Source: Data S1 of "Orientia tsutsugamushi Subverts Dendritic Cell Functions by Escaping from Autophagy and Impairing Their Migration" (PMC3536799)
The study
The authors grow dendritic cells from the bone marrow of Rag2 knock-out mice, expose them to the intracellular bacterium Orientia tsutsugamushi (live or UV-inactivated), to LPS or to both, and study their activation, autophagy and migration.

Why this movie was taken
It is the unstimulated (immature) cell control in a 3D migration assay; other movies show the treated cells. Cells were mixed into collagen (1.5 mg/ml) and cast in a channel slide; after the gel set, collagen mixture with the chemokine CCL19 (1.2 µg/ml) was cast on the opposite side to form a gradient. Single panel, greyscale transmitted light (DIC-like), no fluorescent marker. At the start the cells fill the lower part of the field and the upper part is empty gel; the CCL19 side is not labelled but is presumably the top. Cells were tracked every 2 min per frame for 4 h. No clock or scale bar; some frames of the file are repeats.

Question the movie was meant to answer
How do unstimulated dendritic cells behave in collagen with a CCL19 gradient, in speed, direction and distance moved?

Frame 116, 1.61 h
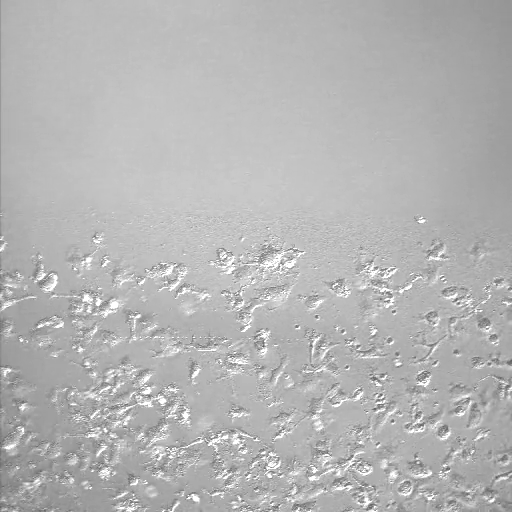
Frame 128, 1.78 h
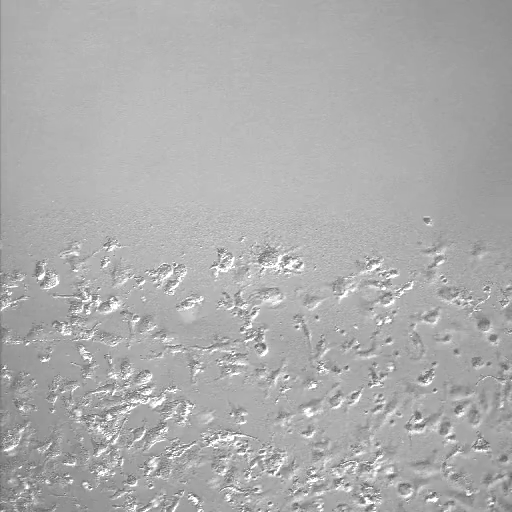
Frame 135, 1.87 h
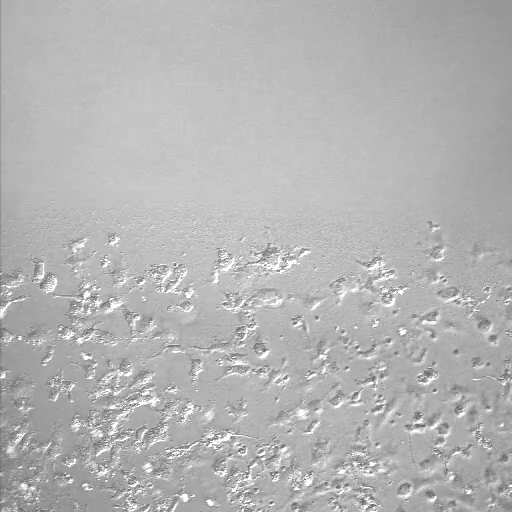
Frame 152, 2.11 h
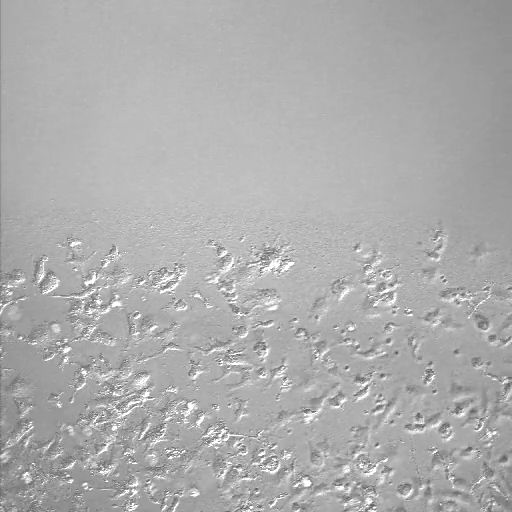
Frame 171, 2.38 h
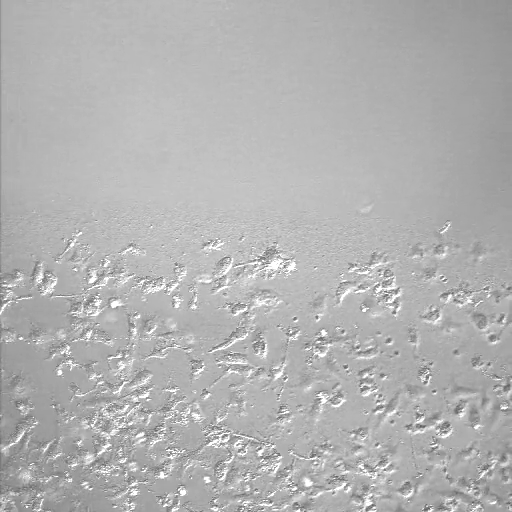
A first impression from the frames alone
A leader cell skates along the far edge of the granular strip for over an hour, then breaks out and climbs. Seen: the small cell reaches the far limit of the granular strip by about 1.5 h. Until about 3.0 h it stays near that level, apart from one drop back to the front, while it moves several of its own diameters sideways. From about 3.0 h it heads toward the presumed CCL19 side and keeps gaining ground to nearly 4 h. Two other small cells (about 1.91-2.11 h and 3.26-3.76 h) also slide along the front side of this strip. Inference: a seam between the two casts or aligned collagen may act as a partial barrier and contact-guidance rail. The control's poor advance would then partly report gel mechanics, not only weak CCR7. A CCL19 step at the seam is another option. One clear track only, and many LPS-treated cells cross a similar strip.

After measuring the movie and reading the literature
Leader cell's pause is probably ordinary wandering
One unstimulated dendritic cell lingers and drifts sideways near a grainy strip in the gel, but the only other cell seen to reach that edge crosses it in about 20 minutes and then lingers longer in clear gel, so ordinary stop-and-go wandering can account for it without a barrier.

The tests that would settle the cause cannot be run here: collagen and CCL19 were not imaged, there is no seamless gel, and only two control cells reach the strip's far edge. What follows concerns those two cells.

The leader is real. It reaches the edge at about 1.5 h, stays within 9 px of it for about 25 min, drops back 8-15 px to touch a front cell, returns, drifts right at nearly constant height, and climbs from about 3.0 h. The stay exceeds an hour only if the return is counted. The climb also pauses: in frames 248-265 the cell again moves sideways, about 48 px beyond the strip. The two other sideways cells exist, but move inside the strip and turn back.

The second cell was not mentioned by the first reader. It crosses the edge in about 20 min, mostly upward, then stays at one height for 1.38 h in featureless gel. So 1 of 2 cells dwells at the edge, and the longest level pause in the movie is away from it. This cell is slightly out of focus and may have passed above the strip.

A random walk using only that cell's clear-gel steps keeps within the leader's height range for 100 min in 29% of fixed windows. The long stay is unremarkable. The sideways run within it is rarer: somewhere in 11-18% of simulated tracks, or 34% if the leader's own steps are included. This does not establish guidance and does not exclude it. An apparent excess of sideways motion among control tracks near the edge was partly texture flicker and is withdrawn.

Only the LPS movie has a comparable seam. LPS cells cross it. Unpaired bands suggest slowing there, but comparing each cell with itself does not show it clearly (n 9), and a larger dip lies 70 px away. 

The source paper does not mention the strip in the passages read. Figure 5 shows control cells moving about as fast as LPS cells with low directionality, which fits wandering. Immature dendritic cells are known to alternate slow and persistent motion (PMC10110959). Boundaries between collagen casts are known to deflect growing vessels (PMC7461918), so the idea is reasonable but unproven here.

Seen: the track, the quick crossing and the pause beyond the strip. Inferred: intermittent motility. Untested: collagen structure, strip depth and chemokine distribution.

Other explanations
1. Seam as partial barrier or contact-guidance rail (about 15%). For: the leader's sideways run is uncommon in the clear-gel null (11-18% per track); 2 more cells slide sideways inside the strip; cast boundaries deflect neovessels (PMC7461918) and guide tumour cells (PMC10753497). In S2 unpaired bands, cells move up more slowly at the droplet line than 20-40 px beyond (1.2-1.4 versus 3.8 px per step) with more sideways share (0.48-0.51 versus 0.37), while S5 is flat; the S2 cell count in frames 20-60 is also higher just above the line (96 versus 48-64 in neighbouring bins). Against: 1 of 2 control cells crosses at once; the two sliders lie at other depths in the strip and turn back. In S2, comparing each cell with itself at and beside the line gives no clear slowing (dvy -0.57 +/- 0.58), no speed loss (+0.97 +/- 0.66) and no extra sideways share (0.03 +/- 0.06; n 9), though 10 px below it dlat is 0.17 +/- 0.07 (n 5) and 10 px above it dspeed is -0.57 +/- 0.26 (n 8). A larger dip occurs 70 px away (dvy -2.78 +/- 0.93, n 7), so such dips are not special to the line.

2. A CCL19 step or late gradient releasing the leader at about 3 h (about 8%). For: the chemokine has to diffuse in. Against: cell 2 went up at about 2.3 h and was stalled while the leader climbed. CCL19 was not imaged; untested.

3. Strip is a slide-surface feature (drying line or droplets) acting on cells touching it (about 7%). For: regular droplet rows in S2. Depth cannot be measured; untested.

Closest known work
Nearest for the explanation: PMC10110959 (opened): immature bone-marrow DCs switch between slow-diffusive, fast-persistent and slow-persistent modes. Same: pause, run, pause. Differs: 2D, no chemokine gradient, no seam.
Nearest for the proposed idea: PMC7461918 (opened): a boundary between two collagen casts deflects growing neovessels parallel to it. Differs: vessels over days, dense collagen measured at the boundary.
PMC10753497 (opened): melanoma cells guided along a collagen-collagen cleft; differs: 6 mg/ml gels, tumour cells.
PMC9234131 (opened): gradient formation is generally not assessed in 3D DC assays; bears on rival 2 only.
PMC3526591, PMC4583262, PMC5936769 seen only as search results. A search for leukocytes at an interface of two collagen gels gave no direct match. Left as new: only the untested idea that such a seam also guides immature DCs.

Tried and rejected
Heading against distance in the control (|dx|/|dy| 1.81 within 10 px of the edge, 1.42 at 40-60 px) looked like guidance, but I withdraw it: detections at x 94-165 just below the edge coincide with no visible cell, so they are texture flicker. Control heading statistics are therefore not usable; only hand-checked tracks are kept. The first null borrowed the leader's own steps and was replaced by a clear-gel null. The unpaired S2 contrast was not confirmed by the paired test. Frames 14-36 show a long protrusion from the front reaching near the strip edge, steeply upward and not along the strip; not counted as a crossing. One high-gain view saturated, so positions of the first sliding cell are rough.

